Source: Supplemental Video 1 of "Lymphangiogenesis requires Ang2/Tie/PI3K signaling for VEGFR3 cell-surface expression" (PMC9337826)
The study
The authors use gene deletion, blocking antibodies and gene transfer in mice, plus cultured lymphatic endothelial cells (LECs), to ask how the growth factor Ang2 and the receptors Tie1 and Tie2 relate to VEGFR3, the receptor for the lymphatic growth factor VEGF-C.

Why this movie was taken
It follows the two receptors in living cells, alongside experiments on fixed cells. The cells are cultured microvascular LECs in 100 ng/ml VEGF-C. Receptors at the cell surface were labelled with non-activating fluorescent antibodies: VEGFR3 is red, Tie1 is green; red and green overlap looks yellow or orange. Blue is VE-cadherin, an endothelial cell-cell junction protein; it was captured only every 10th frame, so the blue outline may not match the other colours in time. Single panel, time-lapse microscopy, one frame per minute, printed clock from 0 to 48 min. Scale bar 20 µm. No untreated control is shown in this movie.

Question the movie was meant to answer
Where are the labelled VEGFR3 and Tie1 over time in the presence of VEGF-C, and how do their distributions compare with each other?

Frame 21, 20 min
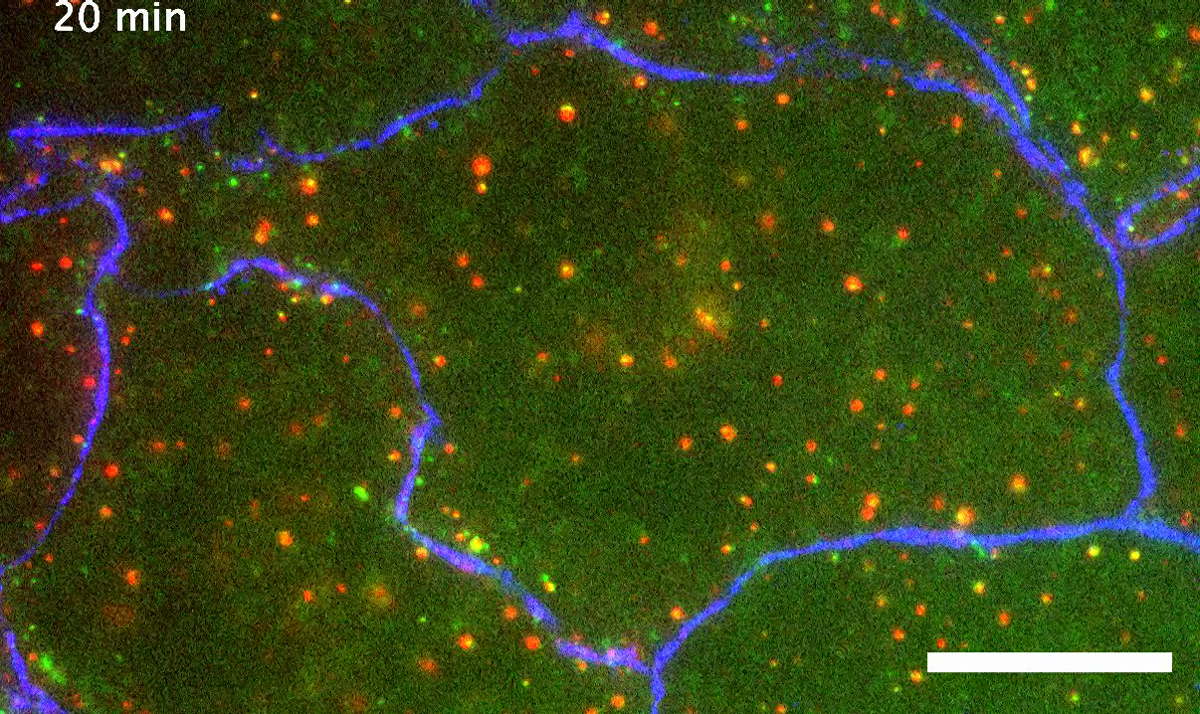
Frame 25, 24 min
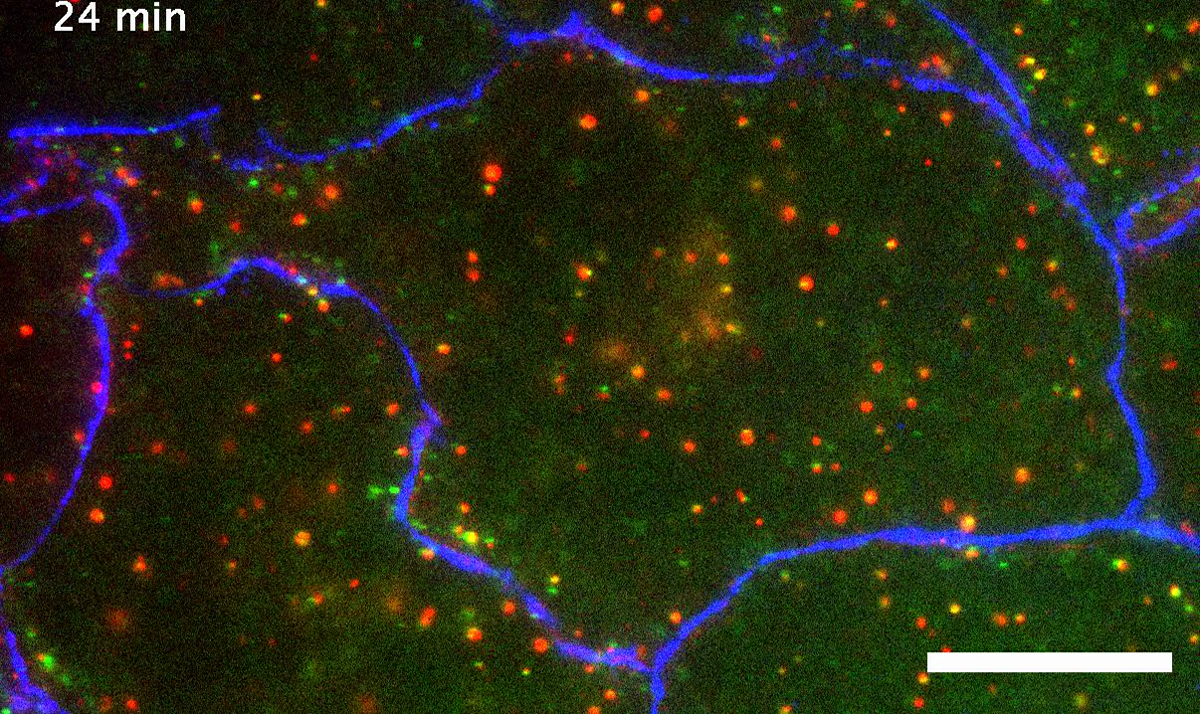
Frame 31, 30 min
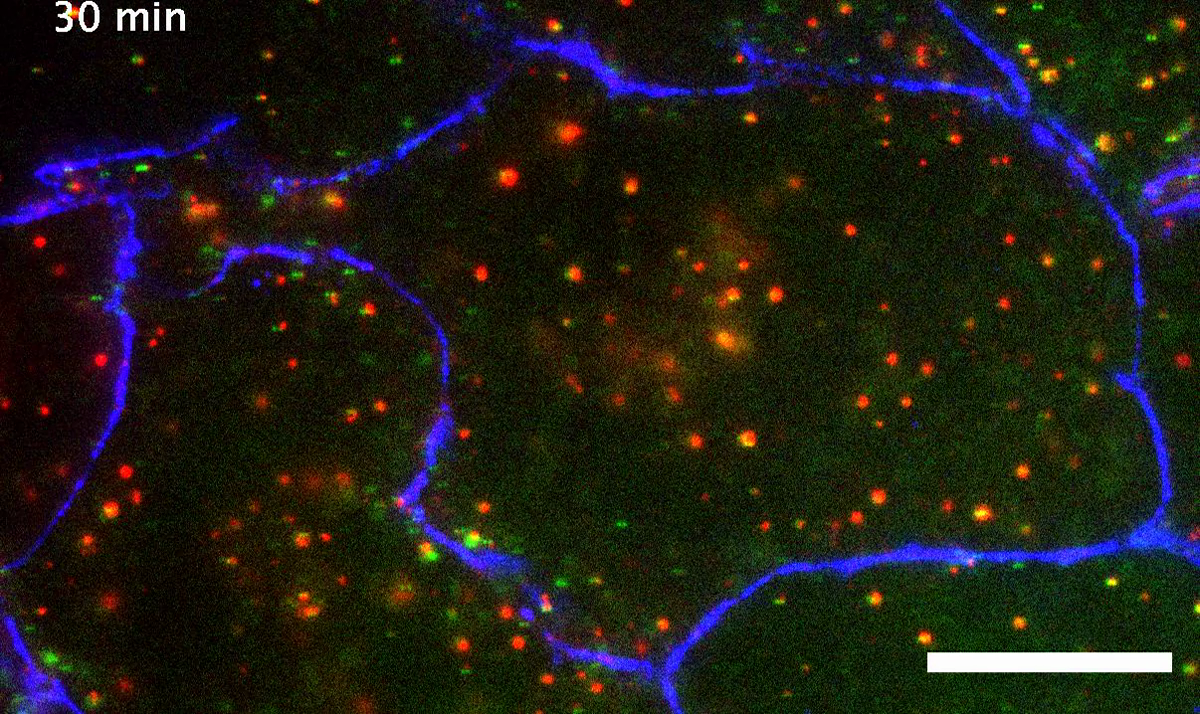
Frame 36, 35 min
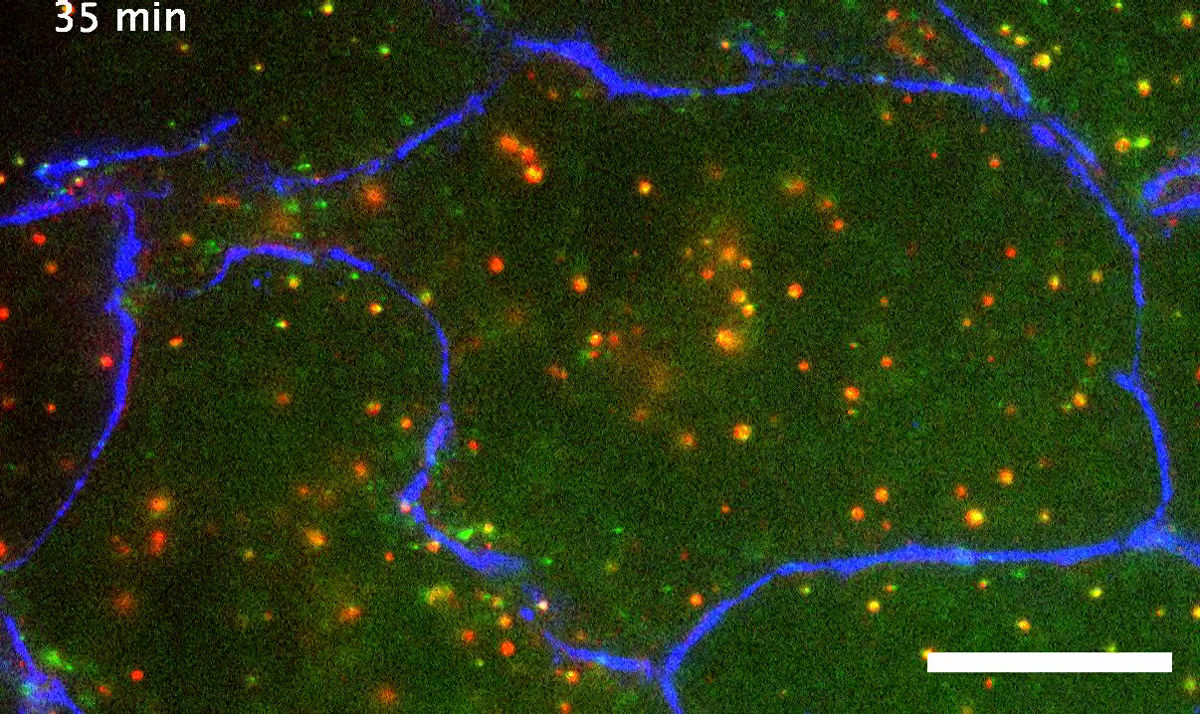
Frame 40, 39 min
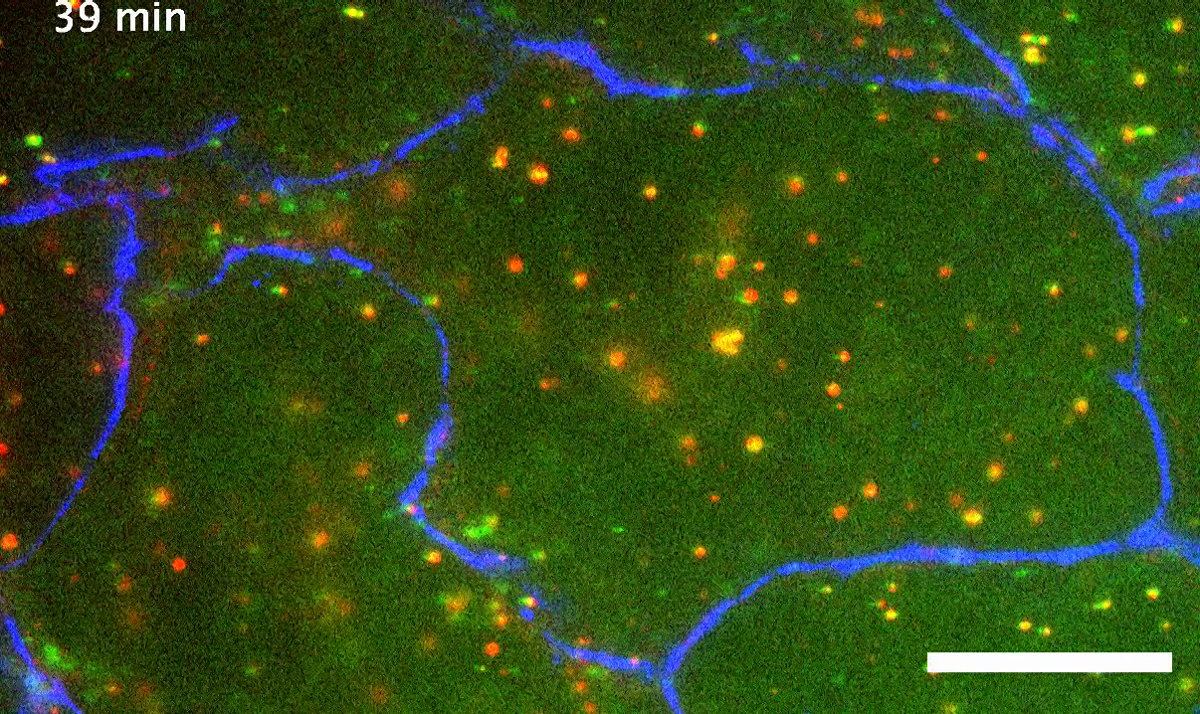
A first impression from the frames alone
Tie1 without evident VEGFR3 persists where VE-cadherin is thinnest, a second weak contact besides the interrupted lower-left border. Seen: VE-cadherin between the thick arched stretch and the corner is only a faint thread at 20 and 30 min and is barely visible in the 40 min image. A small patch and spots of Tie1, mostly without VEGFR3, sit at this end of the thread in many frames from about 20 to 48 min, as a haze near 37 to 39 min and as paired spots at 46 to 48 min. The left arm also keeps other Tie1-dominated puncta while most bright Tie1 puncta elsewhere share VEGFR3 vesicles. The notes reported Tie1 recovering at the lower-left border, where VE-cadherin was interrupted. This is a second place with the same association. Inference: Tie1 may be retained at, or delivered to, weak or remodelling contacts and so escape the VEGFR3 route. Established: Tie receptors can localise to endothelial cell-cell contacts in other settings.

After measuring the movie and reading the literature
Tie1 patch follows a strong moving border
A patch of the receptor Tie1 without VEGFR3 is real at one cell corner, but it moves with the strong cell border there, and its apparent place on a weak thread at 37 to 39 min comes from a border outline refreshed only every ten minutes.

What could not be tested comes first: there is one field, no untreated control, no acid wash and no knockdown. Whether this Tie1 is on the surface or in vesicles, and why it is there, is unknown.

The first reader saw Tie1 without VEGFR3 where VE-cadherin thins to a thread, and proposed retention at, or delivery to, weak contacts. The Tie1 is there: a VEGFR3-poor cluster stands above noise in 29 of 29 frames from 21 to 49. The thread is faint, but equally so at 0 and 10 min.

The position is what fails. VE-cadherin is refreshed every ten minutes, while the border beside the thread slides right. A residual red haze marks this border every minute. From frame 37 to 49 the green cluster lies within 1.5 um of it in 13 of 13 frames. At frame 40 both are near x=154-160, while the frozen blue line is still at 117. The haze 'in the thread' at 37-39 min is therefore mostly a stale-outline effect. Before frame 31 the cluster runs 1-2 um to the other side of the border, and that stretch is less certain.

I also tested the general claim along about 230 um of border per fresh image. Tie1-only density has no negative correlation with VE-cadherin in 5 of 5 images, while VEGFR3 spots do favour strong stretches. Against this, the thinnest third is highest at 10 min, the thread's own density (3 spots in 25 um) is not below average, there are only 12-28 spots per image, and VE-cadherin is saturated. A weak preference is not excluded.

What remains is a border pattern. At 20, 30 and 40 min pooled, 28/87 bright Tie1 spots within 1 um of borders lack VEGFR3, against 1/75 beyond 4 um; removing this corner leaves 25/82. Near exceeds far in 12 of 12 sampled frames from 15 min on. It is absent at 0 and 9 min, weaker for dim spots, inconclusive for the brightest, and small in the upper-right quadrant.

Fresh protein cannot explain it, because all three antibodies were bound on ice and washed before imaging. For the same reason a dim thread may hold unlabelled VE-cadherin.

The paper already has the ingredients: junctional receptors, greater surface loss of VEGFR3 than Tie1, and mostly VEGFR3-free Tie1 vesicles. Supplementary Figures 8-11 do not map it to borders. The contrast is a modest, single-field extension. VE-cadherin in every frame, acid wash and a no-VEGF-C control would test it.

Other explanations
1. Tie1 retained at thin or remodelling contacts (first reader), about 10%. For: patch 1.5-3.5 um from the thread root; frame 11 and thread density. Against: patch follows the strong border, 13/13 frames; no negative correlation in 5/5 fresh frames.
2. New Tie1 delivered to weak contacts, under 5%. Antibodies were bound on ice for 30 min and cells washed, so new Tie1 is unlabelled. Movement or recycling of labelled Tie1 remains possible and untested.
3. Ordinary VEGFR3-free Tie1 vesicles near the border, about 30% as a contributor, compatible with the main reading. For: Fig 5B shows about 43 Tie1 vesicles per nucleus with about 8 double-positive in VEGF-C, and about 33 with almost no VEGFR3 in control. Against: interior bright Tie1 spots here almost all carry VEGFR3 (74/75).
4. Artefact making the patch itself, under 5%: nearby double vesicles stay sharp in both channels. Blur at frames 36-40 may be motion or focus; focal plane untested.
5. The thread is dim because new VE-cadherin is unlabelled: that antibody too was bound before imaging. Possible, untested.
6. Chance or crowding: moving the red map by 25 px makes 82% of near and 91% of far spots red-free, against 32% and 1% observed. Tie1 shares VEGFR3 in both places, less so at borders. Denser red at borders would lower, not create, the red-free fraction.

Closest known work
PMC9337826 (source, opened) is nearest: same cells and labels; junctional Tie1, larger surface loss of VEGFR3 than Tie1, mostly VEGFR3-free Tie1 vesicles. Left as new: only the border-against-interior difference in VEGFR3-free Tie1 over time, in one field.
PMC8379279 (opened, passages): a model in which Ang1/Ang2 bring Tie2 to junctions and Tie1 binds and sustains it there, citing Saharinen 2008 and Fukuhara 2008 (not opened). Same: Tie receptors at junctions. Differs: no VEGFR3, no VE-cadherin thickness.
PMC3250418 (search opening only): VEGF-driven Tie1 cleavage within minutes, then restoration; no location.
PMC4316742, PMC5047623 (search openings only): Ang2/Tie and integrins; no Tie1 at thin junctions seen there.
In seven searches no title or opening shown reported Tie1 enrichment at weak VE-cadherin contacts.

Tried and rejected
Automatic skeleton map: Tie1-only density 0.066 in the dimmest bin against 0.014 per um in the brightest (frames 21, 31, 41), in favour of the first reader. The overlay showed mostly side spurs off the junction, so I retraced it by minimum-cost paths. Its near/far counts share the flaw; replaced by checks. A check gave 26/74 and 1/72 for the 10-20 band; excluding image edges gives 25/73 and 0/66. My earlier statement that there was almost no Tie1 on the thread is withdrawn: its density is not below average. Centroids before frame 21 mix in the arch cluster and were not used. The red-haze peak at frames 20-31 often jumps to a punctum and was not used. Supplement page 26 (Supp Fig 5) is irrelevant.

